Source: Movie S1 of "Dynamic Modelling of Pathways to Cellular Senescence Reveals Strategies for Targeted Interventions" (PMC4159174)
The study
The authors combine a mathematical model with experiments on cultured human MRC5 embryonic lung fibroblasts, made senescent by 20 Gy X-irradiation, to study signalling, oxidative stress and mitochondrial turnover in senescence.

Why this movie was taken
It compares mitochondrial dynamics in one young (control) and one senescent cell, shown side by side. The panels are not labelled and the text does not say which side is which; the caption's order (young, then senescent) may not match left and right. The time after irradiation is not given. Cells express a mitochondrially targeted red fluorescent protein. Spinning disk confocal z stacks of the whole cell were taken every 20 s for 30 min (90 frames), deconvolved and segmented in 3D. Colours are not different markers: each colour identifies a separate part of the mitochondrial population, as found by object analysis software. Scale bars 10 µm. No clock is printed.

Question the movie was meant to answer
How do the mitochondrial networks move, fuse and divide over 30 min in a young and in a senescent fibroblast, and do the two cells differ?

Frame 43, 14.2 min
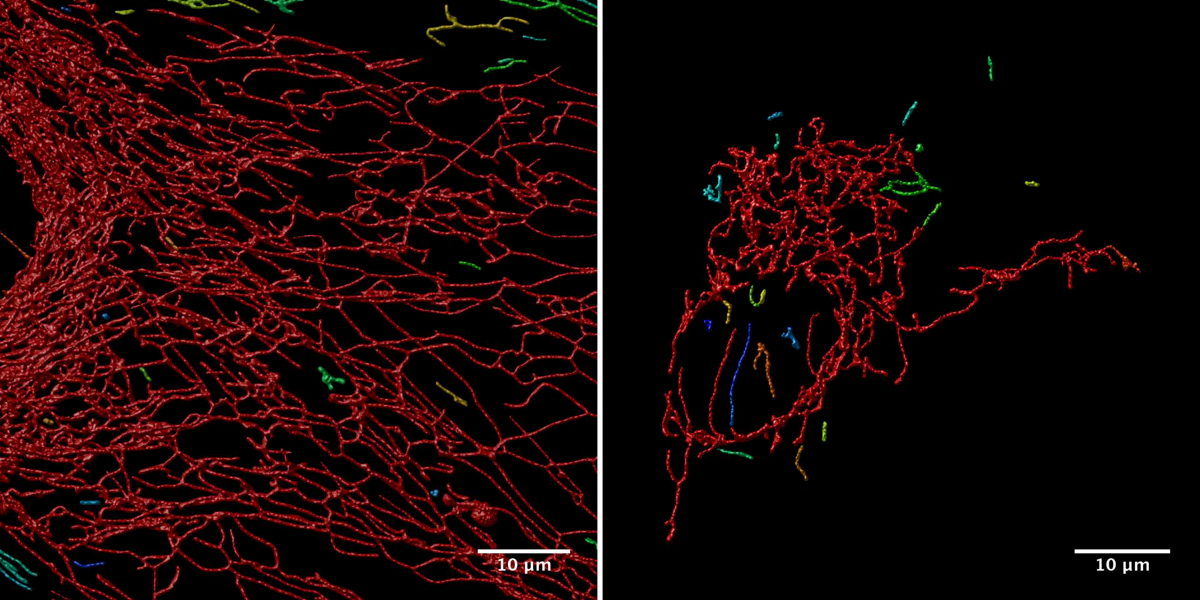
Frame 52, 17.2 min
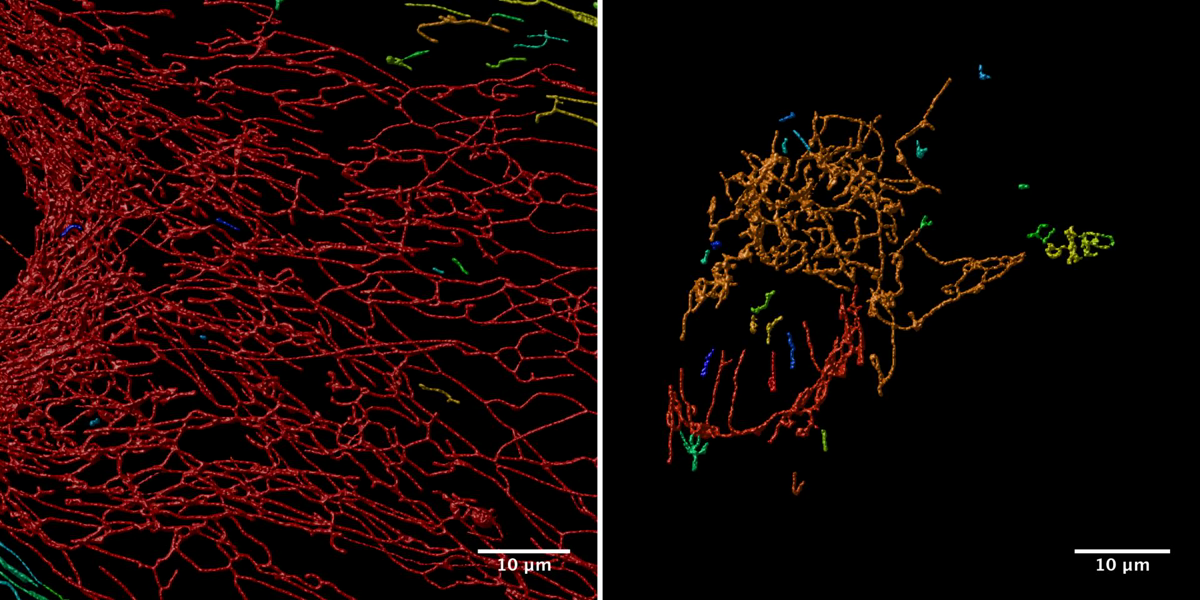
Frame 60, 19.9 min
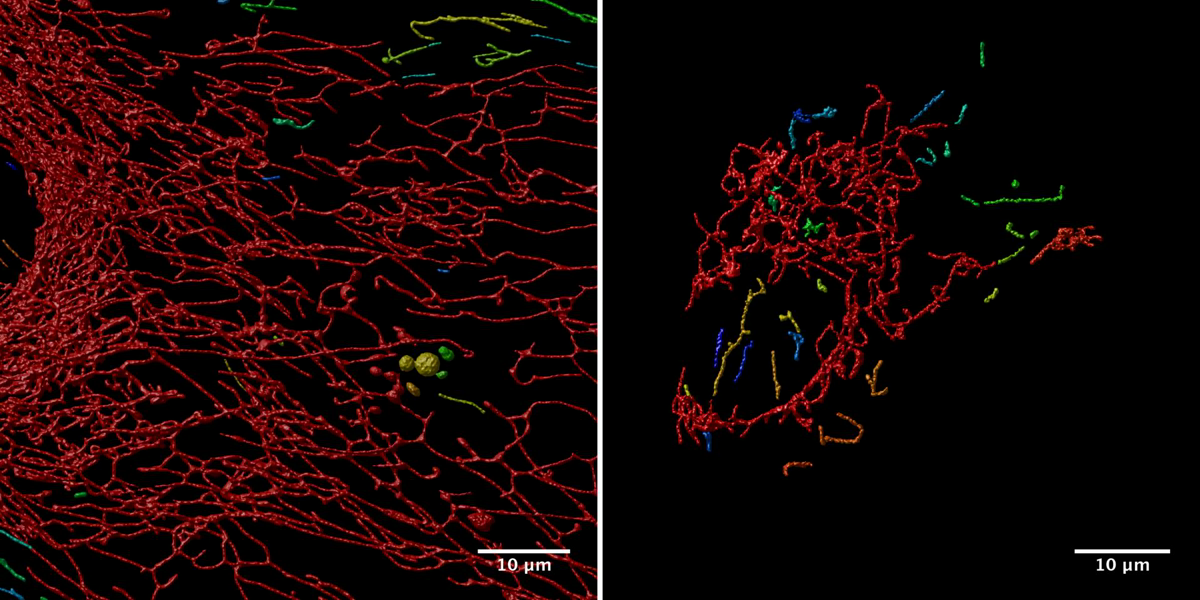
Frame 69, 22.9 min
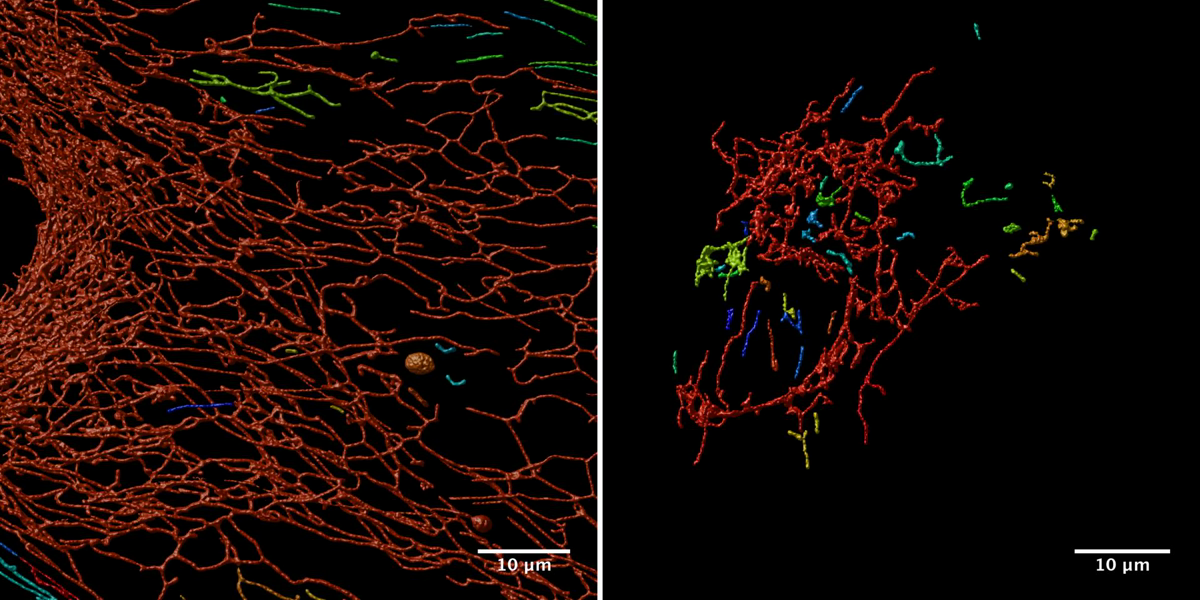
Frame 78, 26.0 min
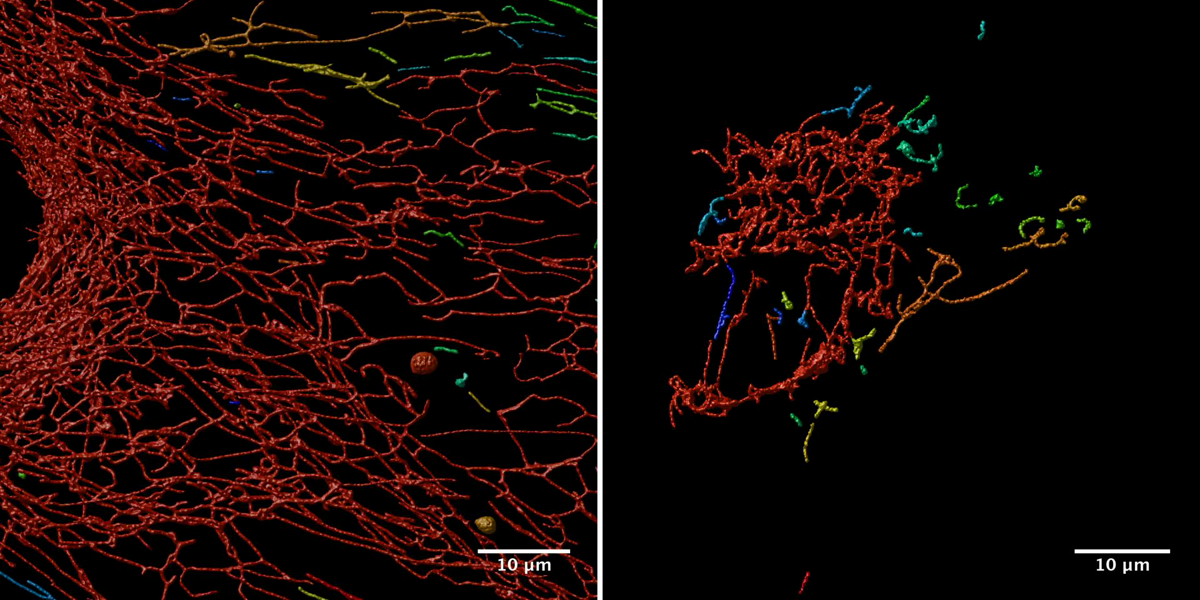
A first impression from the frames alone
A wide zone around the burst breaks into many objects and mostly reconnects in 20 s. Seen: at 19.6 min, beads and short dashes surround the new sphere and several longer tubules beyond it are separate objects; by 19.9 min most of these tubules belong to the main network again. Inference: so many independent fusions in 20 s are less likely than reversible pearling, in which tubules stay continuous through necks too thin to segment. If so, apparent fission during stress can be a membrane shape instability, and object counts would overstate division. It also suggests that the disturbance spreads well beyond the sphere, perhaps as a tension or volume pulse.

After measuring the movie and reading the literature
Mitochondria bead around a burst, then partly recover
When part of the mitochondrial network in one senescent fibroblast suddenly balls up, thin mitochondria mostly within about 10 micrometres turn into bead strings in a single frame; by the next frame, 20 seconds later, several are smooth and joined again while others stay broken or are gone.

The event is real, and is one strong case: 1 of 3 bursts, all in one senescent cell. In frame 58 the peripheral network is smooth and joined. In frame 59 a sphere sits at about (427,362), ringed by beads and dashes on the paths of earlier tubules. Pieces not in the main colour rise from 1-5 to 35 and fall to 6 in frame 60; ignoring colour, components within 16 um go from 2-5 to 24 and back to 5.

A grid test gives the reach. Width unevenness exceeds the box's own recent maximum in 10 of 13 boxes within 10 um, 5 of 17 at 10-15 um and 3 of 50 beyond. 'Wide' therefore means about 10 um, patchy to 15. The lack of change far away, with no repeated frame and unchanged length beyond 30 um, rules out a bad frame or global threshold shift.

Recovery is mixed. About 20 of 26 hand-grouped objects are again on the main network in frame 60, and several strings are smooth on nearly the same path. Yet tubule length at 3-9 um is 31% down in frame 59 and 37% down in frame 60, and 23-25% of paths at 6-9 um stay empty through frame 64. Of path pixels lost at 6-16 um, only 38-53% are refilled in frame 60, and refilling is not ordered by distance as I first thought. The label count also flatters the recovery, since one regained link recolours the whole peripheral net.

Reversible pearling is the best explanation for the strings that smooth out, with true breakage elsewhere. Neck continuity is inferred: a neck below threshold looks like a gap, and no outer-membrane, Drp1 or raw-intensity data exist. Similar reversible pearls are known in fission-poor fibroblasts under red-dye illumination and with DsRed-mito. Light damage is plausible but untested. A spreading tension or volume pulse is not shown: beads are at full extent in the first frame seen.

The burst at frame 26 shows beading in 3 of 3 boxes within 8 um, that at frame 24 in only 3 of 8. No such burst was seen in 16 frames of the single control cell.

Figure 6C identifies this panel as senescent, and its counting box excludes the burst, so the overcounting caution is sound in general but does not touch that count. The passages read do not mention the event. It is a new case of known reversible pearling; what is left as new is its focal setting with mixed outcome.

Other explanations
1. Real fission of all strings, then many fusions within 20 s: about 0.12. For: the analysis calls them separate objects and some breaks last. Against: near-simultaneous smoothing in a cell type with low measured fusion. The first reader's argument is weaker than stated: the large green peripheral net is one object and one restored link recolours it.
2. Mostly injury with real rupture, pearling incidental: about 0.17. Fits the loss at 3-9 um (31-37% of tubule length) and the low refill of lost paths; does not fit the strings that smooth out.
3. Motion or contraction during the z stack as sole cause: about 0.04. Tubules do shift, but motion does not make beads.
4. Segmentation or frame artefact with no shape change: about 0.02. Far boxes do not change and loss persists.
5. A travelling tension or volume pulse is a possible cause, not a separate morphology: not testable, as beads are at full extent in the first frame seen; calcium or light-made ROS fit equally.

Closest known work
Nearest: PMC11853634 (passages opened), fibroblast-specific reversible pearl-necklace mitochondria caused by illumination of red dyes when fission is reduced, also on spinning disk, with intact double membranes. Same: fibroblast, red label, reduced fission, reversible. Differs: dyes, dermal fibroblasts, knockdowns, continuous exposure; no focal burst or lasting loss in the passages read.
PMC5472732 (passages opened): reversible beads-on-a-string constriction of the inner compartment with DsRed-mito in neurons and other cells, independent of the outer membrane. Same form; no burst centre.
PMC13627768 (review, passages opened): pearling as a tension instability; warns that morphology does not prove continuity. Sturm 2025 and Landoni 2026 known only through it.
Left as new: pearling localised around a focal collapse in a senescent cell, with both recovery and lasting loss.

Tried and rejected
Withdrawn after testing: that fate is ordered by distance (recovery outside, loss inside). The refill fraction of lost paths in frame 60 is 0.85, 0.71, 0.46, 0.38, 0.53, 0.28 from 0-3 to 16-20 um, the opposite order if anything, though swollen bodies fill the centre and shifted tubules count as lost. Also withdrawn: a reach of 15-18 um.
Metrics that failed a positive control and are not used as negatives: ring-averaged width CV, bulge count by 2D opening, and largest inscribed width, which did not separate the burst frames or the two cells because dense regions dominate.
Colour alone overcounts, so a colour-free count was added. Drops of total mask at frames 37 and 68 showed no comparable burst in the crop viewed. The control panel is a separate recording, so it is no control for a frame-59 artefact; far parts of the same cell are.

